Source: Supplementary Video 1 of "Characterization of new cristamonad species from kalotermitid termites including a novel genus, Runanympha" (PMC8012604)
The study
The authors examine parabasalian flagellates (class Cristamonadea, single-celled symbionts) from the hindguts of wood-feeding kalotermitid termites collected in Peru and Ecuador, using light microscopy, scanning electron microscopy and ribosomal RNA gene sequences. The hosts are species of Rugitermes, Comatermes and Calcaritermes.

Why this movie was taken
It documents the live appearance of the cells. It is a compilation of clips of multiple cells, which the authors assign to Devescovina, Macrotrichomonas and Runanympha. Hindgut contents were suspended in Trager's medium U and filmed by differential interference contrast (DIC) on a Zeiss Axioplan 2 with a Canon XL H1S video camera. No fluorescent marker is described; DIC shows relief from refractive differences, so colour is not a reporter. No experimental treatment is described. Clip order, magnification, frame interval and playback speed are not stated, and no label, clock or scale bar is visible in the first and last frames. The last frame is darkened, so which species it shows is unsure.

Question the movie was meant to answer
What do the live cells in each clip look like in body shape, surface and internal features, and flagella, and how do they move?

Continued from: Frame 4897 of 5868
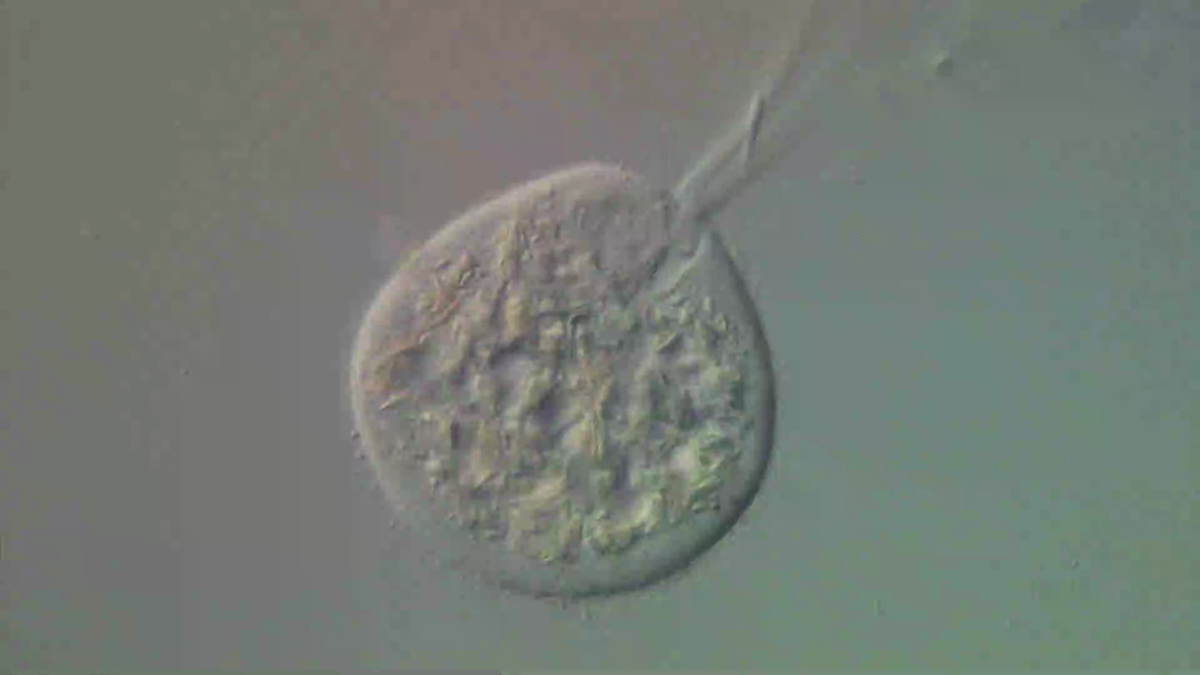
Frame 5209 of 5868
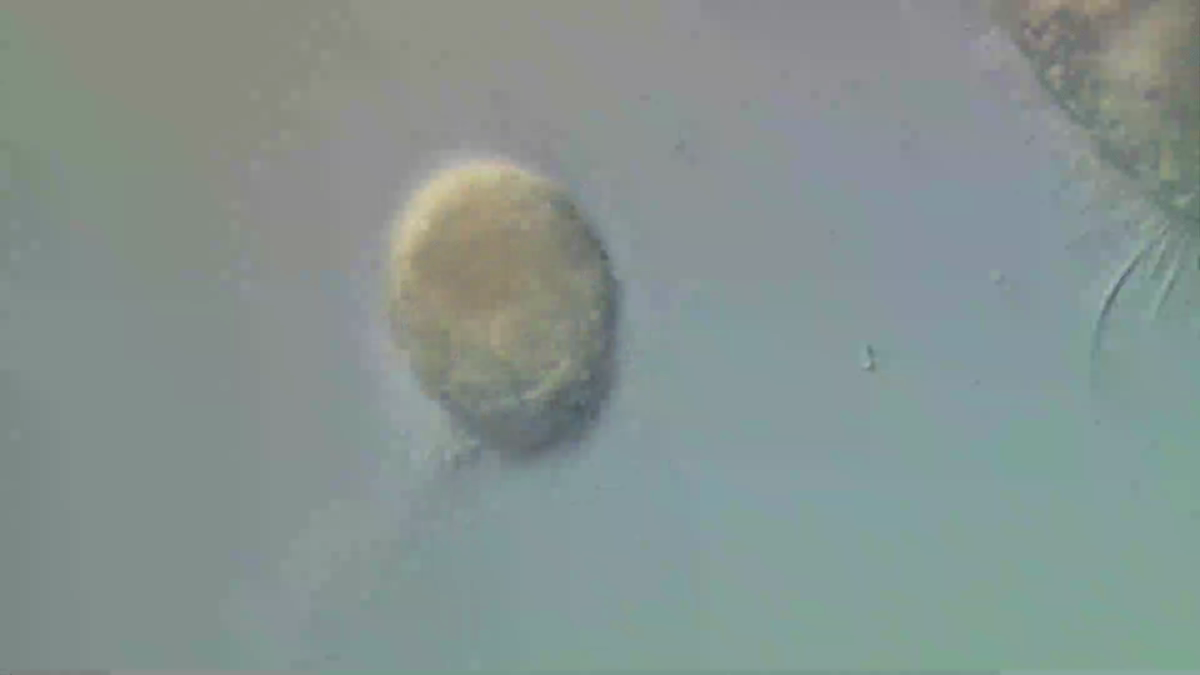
The cell, now captioned *Runanympha pacha* from *Comatermes perfectus*, beats its flagella vigorously and repeatedly without swimming. The bundle swings back and forth throughout the clip: it leans out from the notch, bends at its base into an upright curve, arches over the front, shortens as it points out of the focal plane, and returns. The flagella do not always move as one, because several times the bundle parts into two groups that diverge from the notch, at the widest lying on opposite sides of it. The body and its wood-like inclusions hold still meanwhile, so neither rolling nor stage movement explains the swing. This active bending settles the polarity I left open: the notched pole is the front, and the bundle is not an axostyle shaft. Flagella beating close together probably couple through the fluid, which would keep each group together. The bundle reaches a new position in every sampled view, so it is fast compared with the flank waves of *Macrotrichomonas*, but no rate follows. The cell may be stuck or flattened, since no thrust results.

The finely granular area beside the notch now shows a distinct edge that excludes wood, which strengthens the case for a nucleus.

A smaller, oval, uncaptioned individual follows, blurred strands trailing from one pole beside a clearer cap, probably its flagellar front. A larger neighbour bears splayed filaments, perhaps also flagella. Neither can yet be judged for swimming.

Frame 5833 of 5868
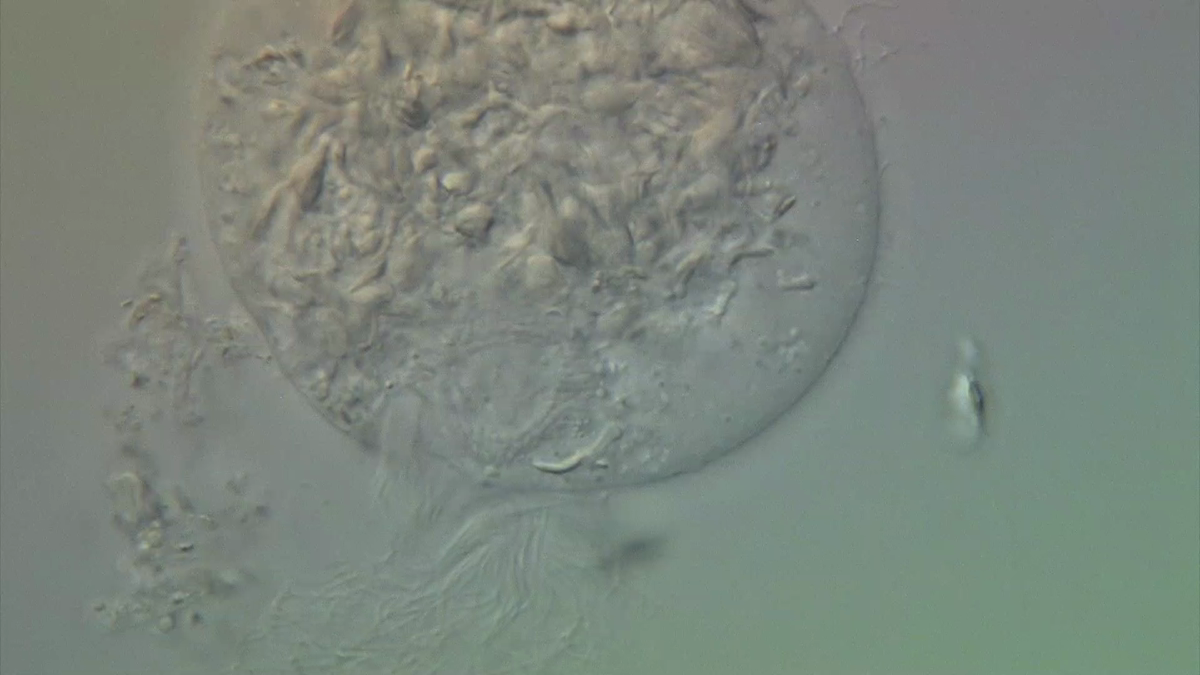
The small flagellate moves actively, gaining little ground. Its flagella swing as a bundle from one side of the front to the other and back, again and again, and the body jerks with them. At least five times it recoils rear-first, by roughly a quarter to a half of its length, in views where the bundle points more or less straight ahead, and settles forward again when the bundle lies to the side. That timing suggests the sweeping flagella push and pull the body. It also jumps sideways once by a little over half a body length, while its large neighbour stays put. Specks change position too, from drift or flagellar currents. The neighbour's splayed filaments hardly move, weakening my suggestion that they are beating flagella; attached bacteria are equally possible.

A different cell follows, uncaptioned and probably *Runanympha*. Its flagella loop, bend into S-shaped curves, fan out and fold again, more than once, while the body holds still apart from a stage shift, so they beat without propelling it. A smooth, circular margin and a broad clear zone suggest flattening or swelling. Near the flagellar base, a rounded, wood-free body, probably the nucleus, is bordered by curved lines that could be axostyle sheets or parabasal Golgi. The fragments barely rearrange, so little cytoplasmic streaming is evident.

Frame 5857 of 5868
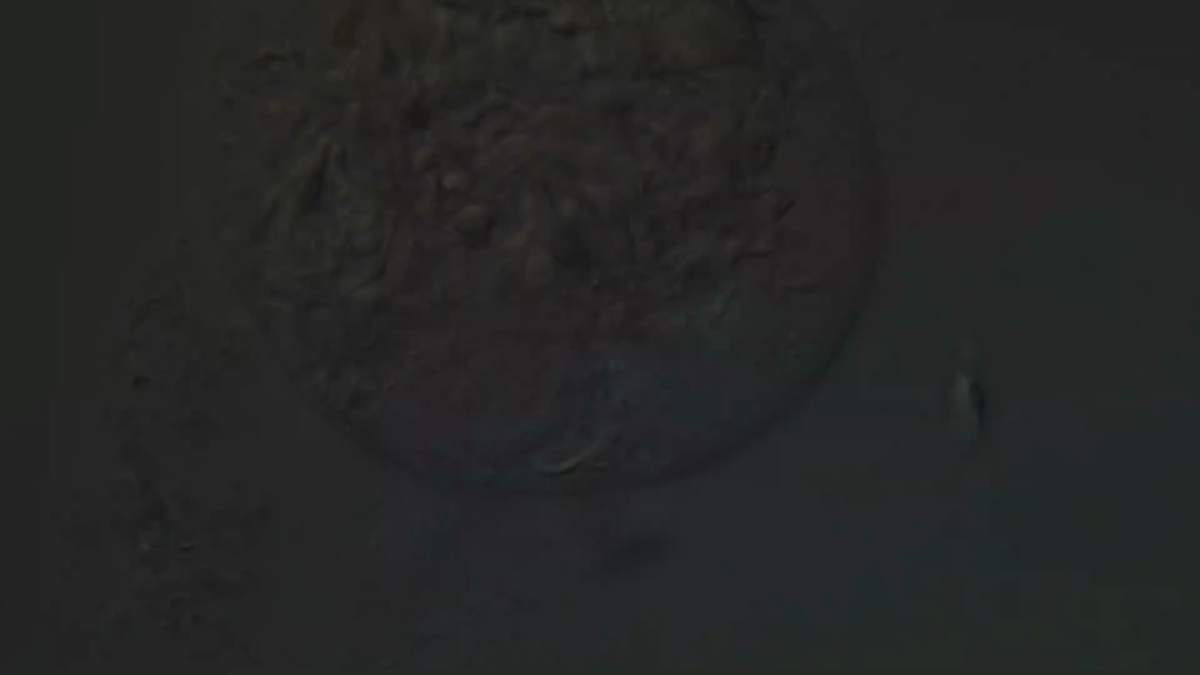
The probable *Runanympha* cell is still beating its flagella without moving itself as the movie ends. Over the first few frames the fan changes shape: the arched strands near the cell margin flatten and spread, while those by the flagellar base become more distinct. The wood-like inclusions, clear cytoplasmic rim and nearby debris all hold their places, so rolling or stage movement does not explain this, although a slight focus change could contribute. A reshaping this quick fits active bending, probably by dynein sliding the flagellar microtubules, as in flagella generally. Playback speed is unstated, so no beat frequency follows, and a full stroke is not visible.

The clip then fades out, so the loss of the flagella and of the probable nucleus from view is editing and does not show that beating stopped or the cell broke down. Its margin remains smooth and unbroken as far as it can be followed, with no sign of lysis. No caption appears, so the species stays open.

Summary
These parabasalian symbionts combine a stiff internal axis, flagella at the front and a body packed with probable wood. In relatives, engulfed wood is digested and fermented to products the termite uses; the movie shows inclusions but no uptake or digestion. Successive clips show different individuals. *Devescovina sapara* swings nearly 20 degrees and advances about a third of a body length head first (frames 1–241), its straight tail turning with the body as an axostyle-stiffened cell should. One *D. aymara* gains nearly a body length beyond drift; others stay in place or swing (541–961). *Macrotrichomonas ashaninka* rocks without headway, and a similar cell slips tail-first (961–1945). *M. secoya* and similar cells send waves rearward along one flank, probably through the cresta and trailing flagellum, and one pivots (1945–2869); *M. yanesha* and a similar cell flex without swimming (2869–3745). *Runanympha illapa* and similar cells bear a nearly still plume of many flagella and a banded probable Golgi (3793–4897). *R. pacha* swings its flagella repeatedly (4897–5209), a small cell recoils as its bundle sweeps, and a probable *Runanympha* loops and fans its flagella without propulsion (5209–5857). Most apparent internal change is refocusing.

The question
The movie answers this partly. Body form is clear: tailed *Devescovina* (frame 1), wood-packed *Macrotrichomonas* (1693, 3085) and many-flagellated *Runanympha* (4501). Surface filaments are plain at 2281–3745, though bacteria and flagella are not always separable. Inside, probable wood is evident throughout and banded parabasal bodies at 2491–2741 and 4501–4861; nuclei, axostyles and crestas are mostly inferred. Flagellar action is well shown: rearward flank waves at 1945–2731 and bundle swinging at 4897–5541. Sustained swimming is not. Large cells gain little ground, and holding still may reflect oxygen, flattening or sticking. Unstated playback speed prevents beat rates in real time. Uncaptioned clips leave some species uncertain.

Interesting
*Runanympha*-like cells show evenly spaced ridges that cross the midline at one depth and form two rows at another (4501–4861). This suggests a Golgi coiled or hooped around the axostyle or nucleus. I am fairly confident of a wrapped arrangement, less so of its core. Serial electron microscopy, or Golgi, tubulin and DNA labelling, would test it.

In *M. secoya*, waves form at the front and run rearward about every 130 frames, yet the cell goes nowhere (1945–2281). The direction is convincing; that the flagellum drives the cresta is an inference. Timed high-speed imaging of free and held cells would show whether the wave gives thrust.

*R. pacha* flagella swing in a bundle that repeatedly parts into two groups (4897–5209). Hydrodynamic coupling or physical linkage could hold each group together, and the flagella may arise in separate fields. The parting is convincing; the mechanism is a guess. Imaging at different medium viscosities, with electron microscopy of the flagellar base, would separate these.

*M. secoya*-like cells carry a dense fringe, and one *M. yanesha* looks sparser than a probable second (2281–3745). Filaments rearrange without moving the host, suggesting motile ectosymbionts, possibly spirochetes. Bacterial identity is likely but unproven, and a species difference is doubtful. Bacterial rRNA in situ hybridization and counts across many hosts would test both.

